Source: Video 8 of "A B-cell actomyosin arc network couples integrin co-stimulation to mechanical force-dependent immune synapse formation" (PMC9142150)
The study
The authors place mouse primary spleen B cells on activating surfaces (coated glass or planar lipid bilayers) and use super-resolution imaging to study actin at the contact. They ask whether engaging the B-cell integrin LFA-1 with its ligand ICAM-1, in addition to stimulating the B-cell receptor with anti-IgM, affects that actin.

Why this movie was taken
It compares two bilayer compositions. Each panel shows one live primary B cell expressing GFP-F-Tractin (green), a reporter for F-actin, on a fluid planar lipid bilayer. Left (8A): bilayer labelled anti-IgM. Right (8B): bilayer labelled anti-IgM + ICAM-1. The published caption gives the two panels the other way round; the labels printed in the frames are followed here. TIRF-SIM imaging, which shows the cell surface next to the bilayer; one image every 5 s for 300 s (printed clock 00:00 to 05:00, min:s). Scale bar 5 µm.

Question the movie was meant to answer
How is F-actin organised at the contact with the bilayer, and how does it change over time, with and without ICAM-1?

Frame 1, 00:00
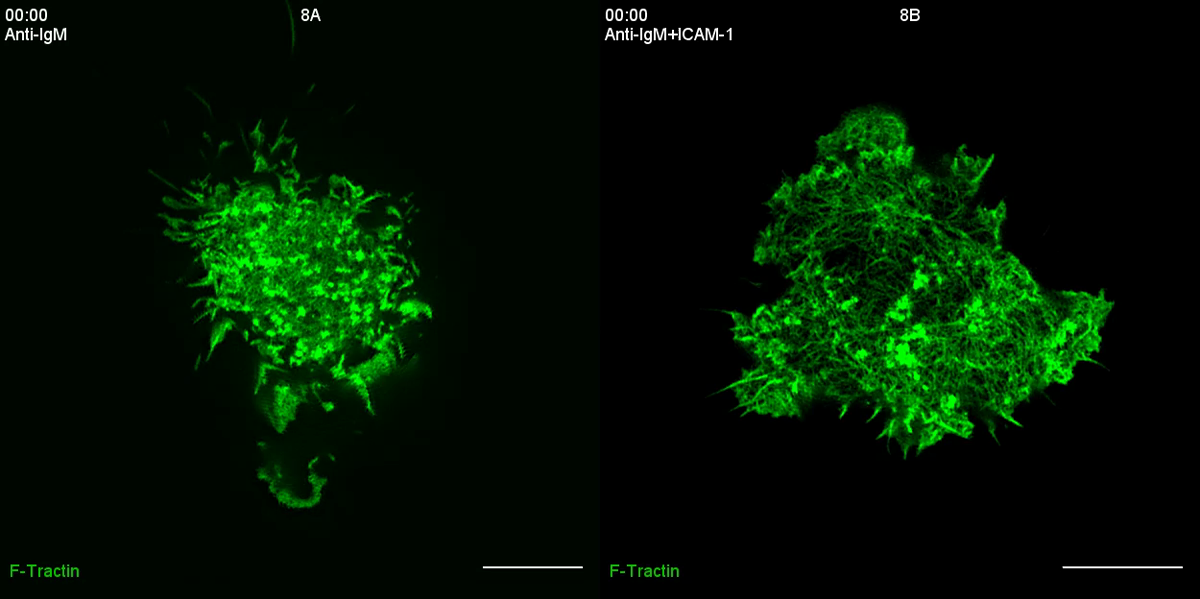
A B cell recognizing surface-bound antigen flattens against it and builds an immune synapse. Here anti-IgM in the fluid bilayer stands in for antigen by engaging the B-cell receptor (BCR), and ICAM-1, in one bilayer only, engages the integrin LFA-1. From other work, BCR signalling drives Arp2/3-dependent branched actin that pushes the edge outward, while retrograde flow and myosin II contraction help carry receptor clusters toward the centre. In T-cell synapses, formin-made filaments are also organized by myosin II into arcs inside the edge. The comparison asks whether LFA-1 engagement changes which actin structures the B cell builds.

Both cells are already spread, so the clock does not start at first contact. On anti-IgM alone, F-Tractin reports a compact contact crowded with short actin clumps and foci, probably branched actin, fringed by spikes and detached-looking patches where only parts of the membrane probably lie within TIRF range. With ICAM-1, the cell holds a broader, more continuous contact: a mesh of fine filaments, some gathered into long, gently curved bundles, with actin-rich lobes and spikes at the edge and a few bright foci inside. No closed ring of arcs is evident yet, and one frame cannot show flow or contraction.

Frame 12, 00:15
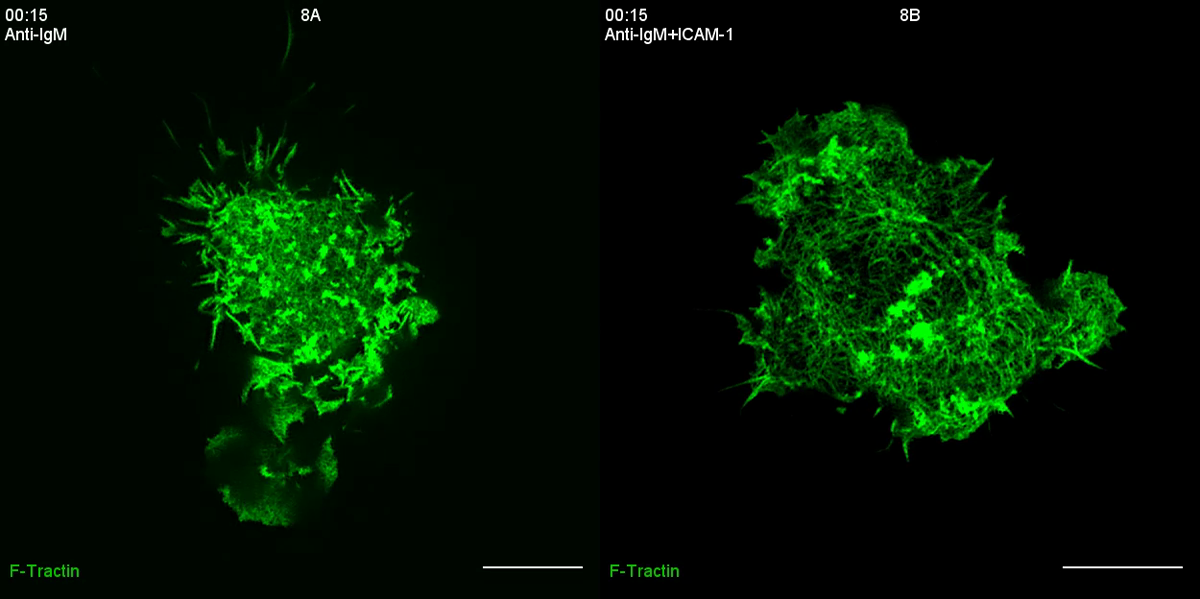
Both cells keep remodelling their edges much faster than their interiors, as expected if actin polymerization drives local probing of the bilayer. On anti-IgM alone, the detached crescent widens within 15 s into a patch nearly twice as broad, with an actin-rich rim and dim middle. This is probably a lamellipodial lobe spreading over the bilayer by branched polymerization, although membrane settling into TIRF range could contribute. The main contact barely grows, and its short clumps and spikes rearrange without joining into long bundles or flowing inward appreciably.

With ICAM-1, the cell pushes a new lobe out at its upper-left flank, where F-Tractin brightens into ruffle-like clumps, while the opposite lower-left lobe thins to spikes and the right lobe narrows at its neck. Inside, the central foci largely persist and bundles curve around the sparser interior. The network around them is already streaming inward from all sides, at about 0.5–0.8 µm/min some 3–5 µm from the centre and more slowly further in. Polymerization pushing back from the edge and myosin II pulling on filaments could each drive this flow; LFA-1 adhesion may supply the grip.

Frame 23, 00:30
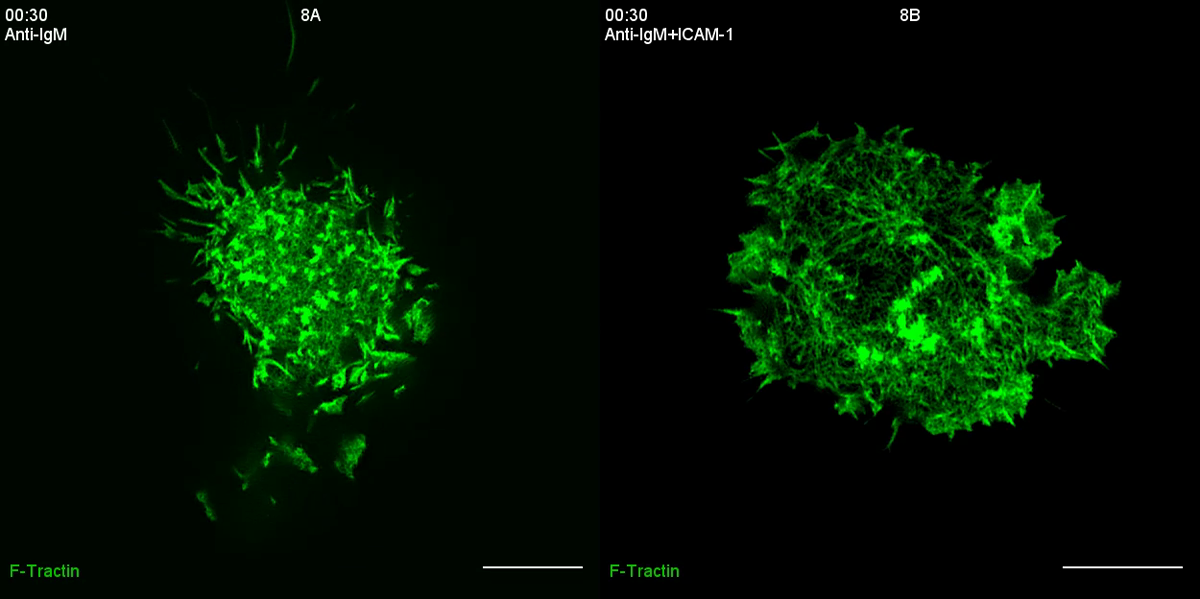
On anti-IgM alone, the B cell fails to hold the lobe it had just extended. The lobe's actin rim is mostly gone within about 5 s, and by 00:30 only scattered patches remain. Loss this fast suggests poorly anchored membrane lifting out of the TIRF layer, perhaps along with filament disassembly, so the lobe's earlier widening may also have been partly membrane settling. The main contact keeps its short clumps and foci, which continue to rearrange without forming long bundles and without net inward flow.

With ICAM-1, the cell shifts its protrusive activity around the edge. A small bud on its right flank advances nearly 2 µm into a broad lobe with bright actin at its base, probably through local Arp2/3-driven polymerization, and a smaller lobe grows on the left flank. The upper-left ruffle meanwhile thins to a spiky mesh. The curved bundles and central foci persist while this edge turns over, but the network that makes them is moving: it flows inward at about 0.5–0.7 µm/min and slows to about 0.3 µm/min beside the sparse centre. The arc-like layout is therefore probably renewed from outside rather than static.

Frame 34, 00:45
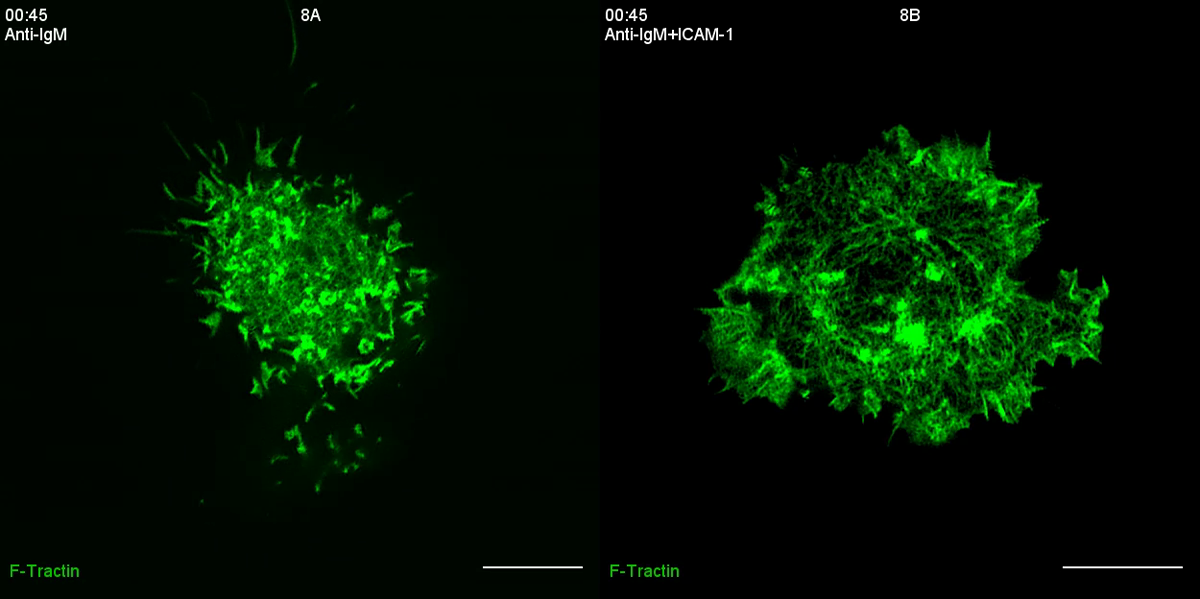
With ICAM-1, the B cell's interior actin becomes more clearly arranged as arcs, and those arcs move inward: F-Tractin-rich bundles outline much of the sparse centre while the surrounding network converges on it at about 0.6–0.8 µm/min. In other lymphocyte synapses, formin-made filaments organized by myosin II give this layout and inward sweep (T cells, PMC5560663). Here the movement is visible but myosin is not, so contraction is a likely cause alongside push from the edge. The elongated central cluster breaks up into a compact focus and a separate smaller one, showing that foci remodel even where the flow is slowest. Around this interior, the cell spreads a fan-shaped lobe at its lower-left flank, mostly by 00:40, and fills in its upper-right edge, probably by Arp2/3-driven growth. The upper-left edge withdraws, leaving small actin remnants.

On anti-IgM alone, the cell tries another lobe below the main contact. It rounds up and dims by 00:40, then only scattered foci remain at 00:45, again suggesting poor anchorage. Many peripheral spikes shorten, and the main contact keeps irregular clumps over a finer mesh, without arcs or net inward flow.

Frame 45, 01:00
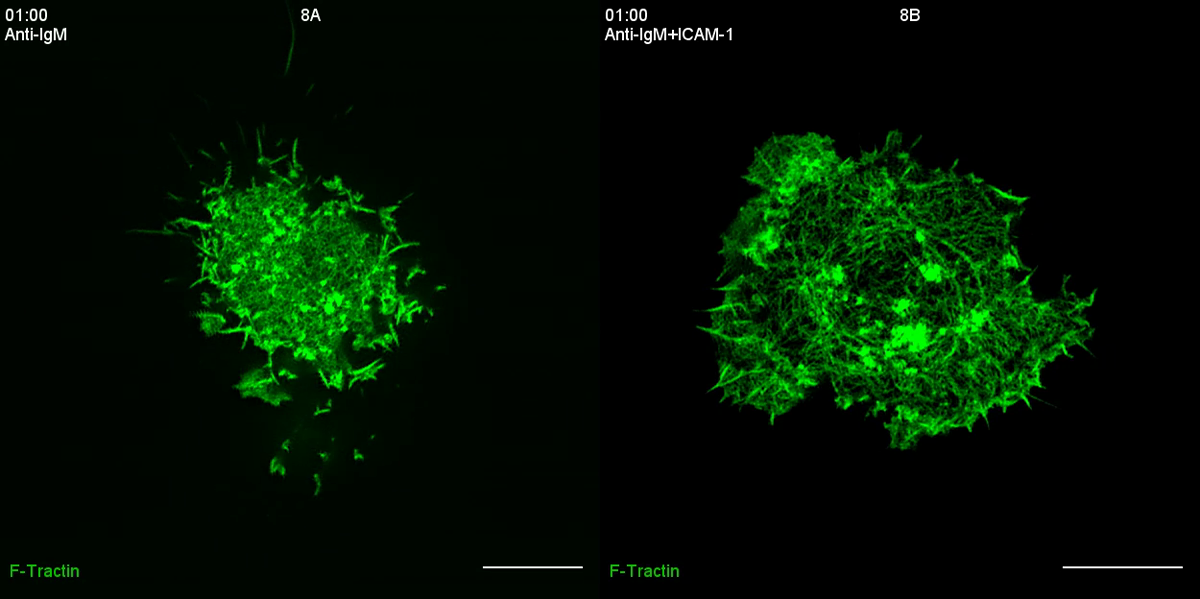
With ICAM-1, the B cell again moves protrusion around its edge while its interior keeps its layout. The upper-left flank, which had withdrawn, grows a new lobe over about 10 s with F-Tractin brightest at its base, probably through renewed Arp2/3-driven branching. The upper-right ruffle is mostly lost by 00:50, leaving a sharp corner and fine bundles, and the lower-left fan thins to spikes. The right lobe's neck fills in, so it merges more broadly with the main contact. Inside, filaments encroach on the sparse centre and blur its outline. The network between edge and centre still moves inward at about 0.5–0.6 µm/min, yet several bright foci barely shift as the largest loosens. The bundles therefore appear to stream past the foci, which are probably held at the membrane or rebuilt where they stand.

On anti-IgM alone, large clumps give way to a finer mesh with smaller foci, perhaps as branched patches disperse. A small lobe spreads from the lower edge, while the detached remnants below dwindle further. No arcs form.

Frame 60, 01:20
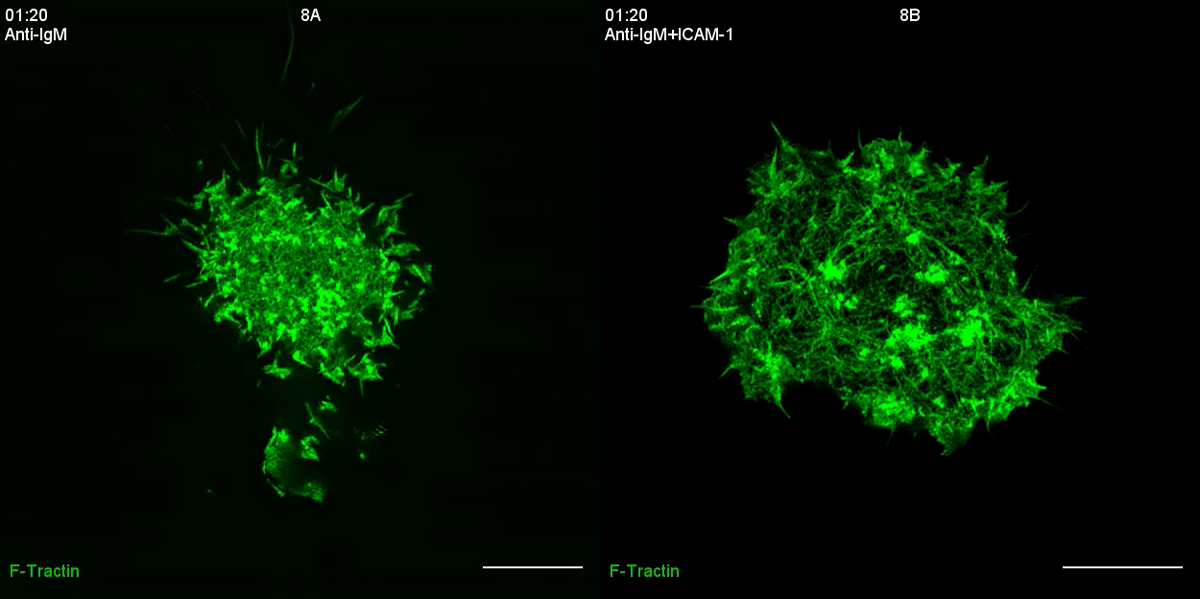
With ICAM-1, the B cell now joins its separate lobes into a more continuous margin while its interior network keeps flowing inward. The upper-left ruffle thins to a spiky mesh and the left flank fills in beside it, while new F-Tractin-rich clumps build along the top and bottom edges, probably by branched polymerization. Inside, bundles move toward the sparse centre at about 0.5–0.6 µm/min but slow and vanish near its border, so the open centre does not close. Scattered puncta on its left gather by about 01:10 into a compact focus from which filaments fan out. Across the centre, the largest cluster keeps fragmenting as the one to its right enlarges. The foci thus turn over locally, or cluster over short range, without riding the flow.

On anti-IgM alone, the detached lobe returns where it was lost: a thin curved rim at 01:10 becomes a crescent patch by 01:20. This recurrence suggests that the membrane repeatedly touches down, with local actin polymerization, without holding its contact. The main contact turns clumpier again and its clumps creep inward at about 0.2–0.3 µm/min, a weak drawing-in that forms no arcs.

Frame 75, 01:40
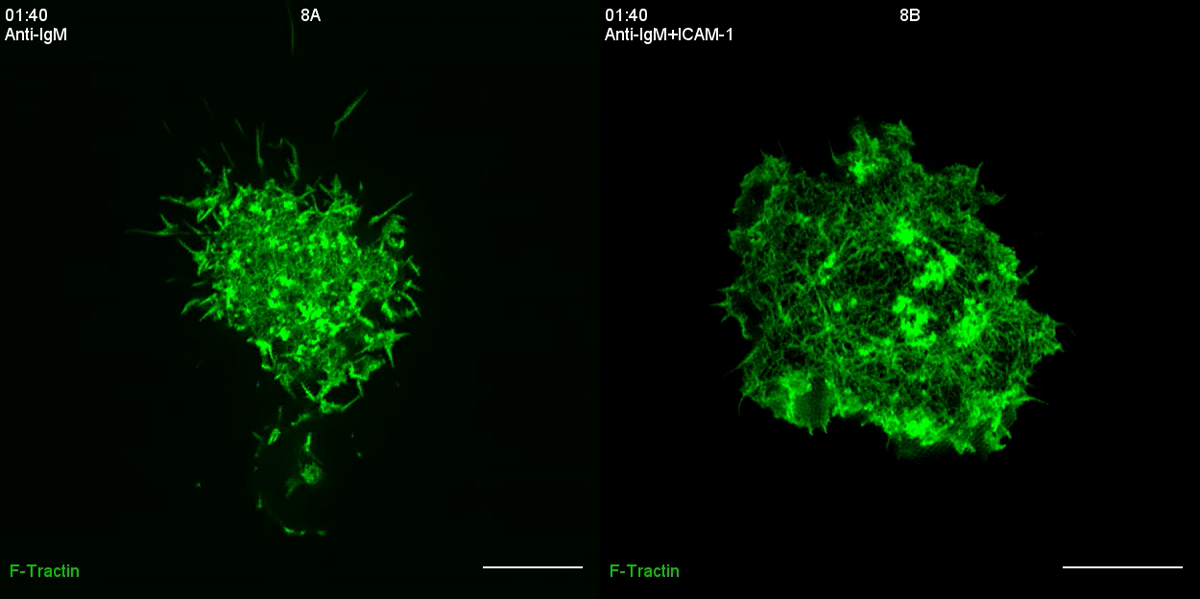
With ICAM-1, the B cell redistributes its interior actin foci by local turnover. The compact focus on the left of the sparse centre dissolves mostly within 10 s, while the focus at the centre's upper right swells, and bundles tie it to an enlarging neighbour until the two nearly join. Because foci are lost on one side and grow on the other with little displacement, assembly and disassembly, or short-range clustering, explain them better than transport. The arcs become harder to tell from the mesh, yet that mesh still converges at about 0.4–0.6 µm/min, so inward flow does not depend on arcs looking distinct. At the margin, an upper lobe extends and then narrows above a bright clump, the left and right flanks pull in, and a smooth sheet fills the lower-left notch, perhaps newly settled membrane with little resolved actin.

On anti-IgM alone, the lobe's rim moves outward about 1.5 µm while thinning to dots, so its edge advances with little resolved actin behind it. The main contact remains clumpy, extends spikes toward the lobe and draws its clumps inward slightly.

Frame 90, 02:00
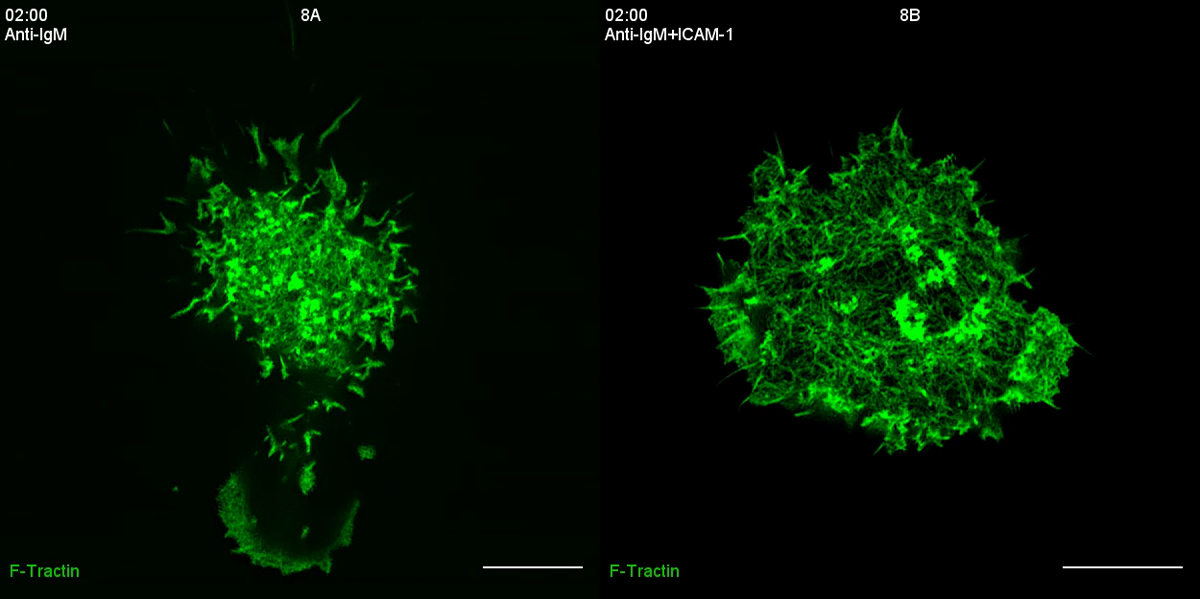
On anti-IgM alone, the B cell turns its faltering lobe into an actively spreading one. The dotted rim becomes continuous by 01:45, then thickens into a broad, spiky crescent while moving outward nearly another 2 µm. Such steady advance with F-Tractin filling in behind favours lamellipodial, Arp2/3-driven growth over passive membrane settling, with the thin rim as its early stage. The lobe's middle stays dim, and the main contact pulls back from it, still clumpy and without arcs.

With ICAM-1, the cell's foci rearrange locally while the network around them keeps moving inward at about 0.4–0.6 µm/min. The central cluster compacts, and a curved bundle links it to the right-hand focus, enclosing a small actin-poor patch. Meanwhile the upper focus thins. On the left, a small focus beside the sparse centre brightens by 01:50 and dims by 02:00 as the earlier left focus rebuilds at its old site, which suggests a lasting site of actin assembly. Arcs around the sparse centre sharpen around 01:50 as bundles feed in from outside; the centre stays open. Left- and right-flank lobes extend, while the upper clump disperses into mesh.

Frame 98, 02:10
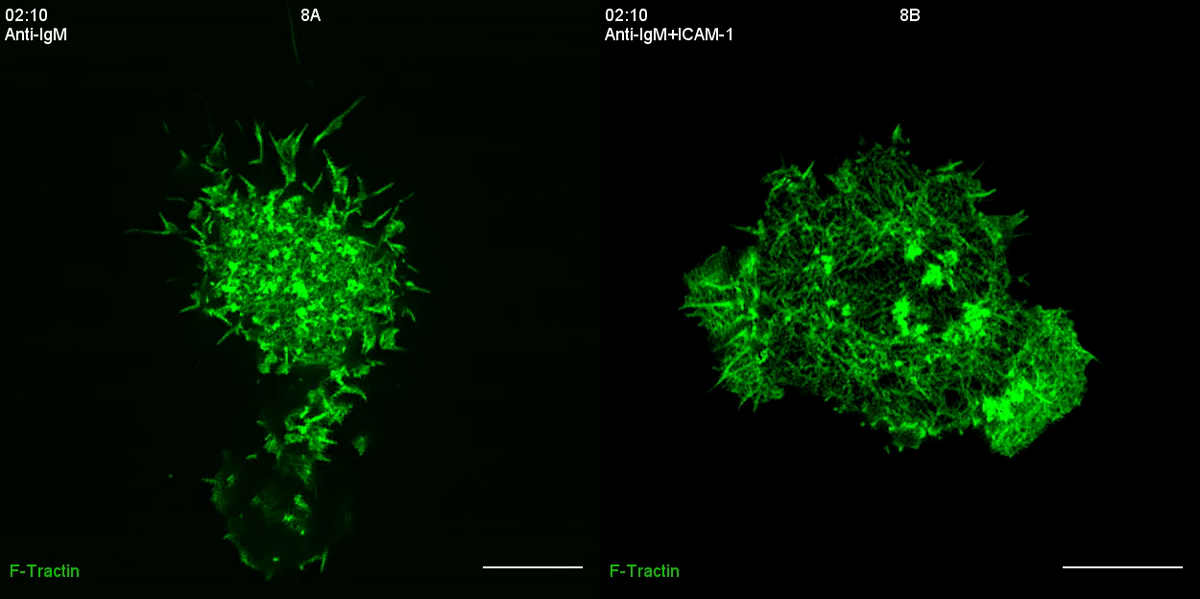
With ICAM-1, the B cell concentrates spreading in two lobes on opposite flanks. The right lobe's lower edge advances about 2 µm in 10 s, packed with fine F-Tractin-rich mesh and a bright clump at its base, probably through Arp2/3-driven branching. The left lobe pushes out about 1 µm, with dense bundles behind it, while the lower-left and bottom margins lose their clumps and pull in. Inside, the central cluster shrinks and its curved link to the right-hand focus breaks up, so that arrangement was transient. The foci stay nearly in place by local turnover while the mesh and bundles around them continue inward at about 0.4–0.5 µm/min, so outward spreading at the edge and inward flow behind it run at the same time.

On anti-IgM alone, the spreading lobe loses its actin crescent, leaving dots and short spikes near the former edge. Because a faint haze still fills its outline, filament disassembly probably contributes more than membrane lifting. Meanwhile clumps between the lobe and the main contact gather into a jagged bridge, without bundling into arcs, and the main contact shows no net flow.

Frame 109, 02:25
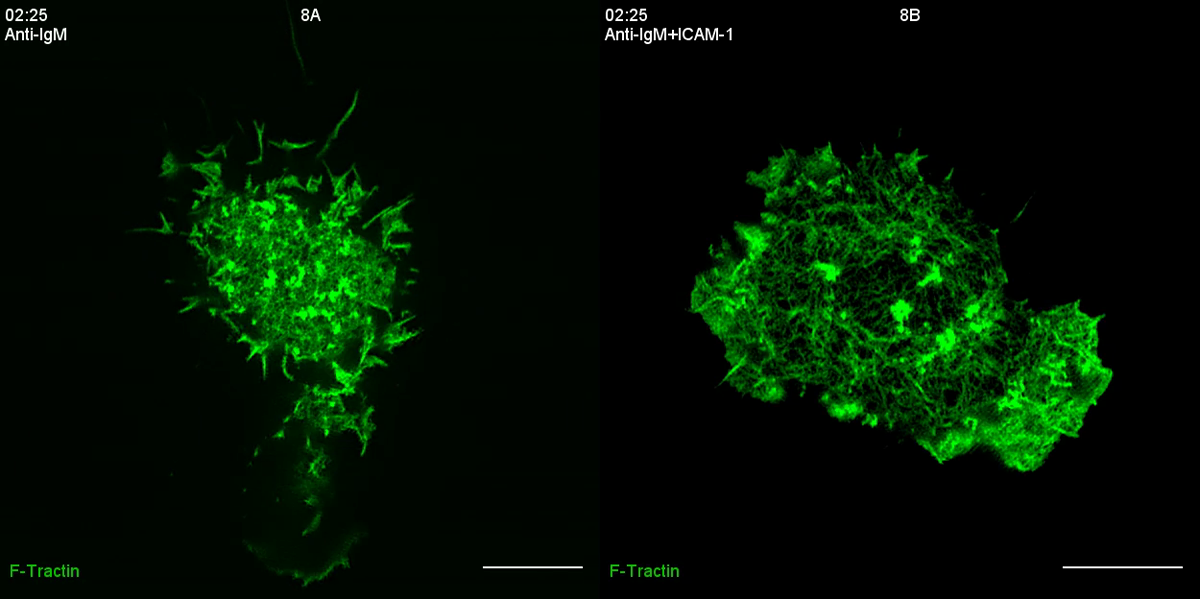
With ICAM-1, the B cell turns its right lobe from a local burst into a broader spreading front. The clump at the lobe's base disperses into a sheet by 02:15, and F-Tractin then fills toward the lower edge and along the neighbouring bottom margin, which advances about 1 µm. This is probably Arp2/3-driven branching moving outward with the edge; by 02:25 the sheet resolves into coarser ridges. The upper-right margin meanwhile withdraws, leaving a detached spike, probably a retraction fibre, while new ruffles build at the upper left. Inside, the left focus brightens again and the upper foci thin. The right-hand focus dwindles as another grows just below it. Their positions barely change, although the filament network around them flows inward at about 0.4–0.6 µm/min, so the foci turn over locally instead of being carried.

On anti-IgM alone, a curved actin rim rebuilds at the lobe's far edge by 02:20 and dims without vanishing by 02:25, suggesting that polymerization there waxes and wanes. The bridge's lower end thins, and the main contact remains clumpy, without arcs.

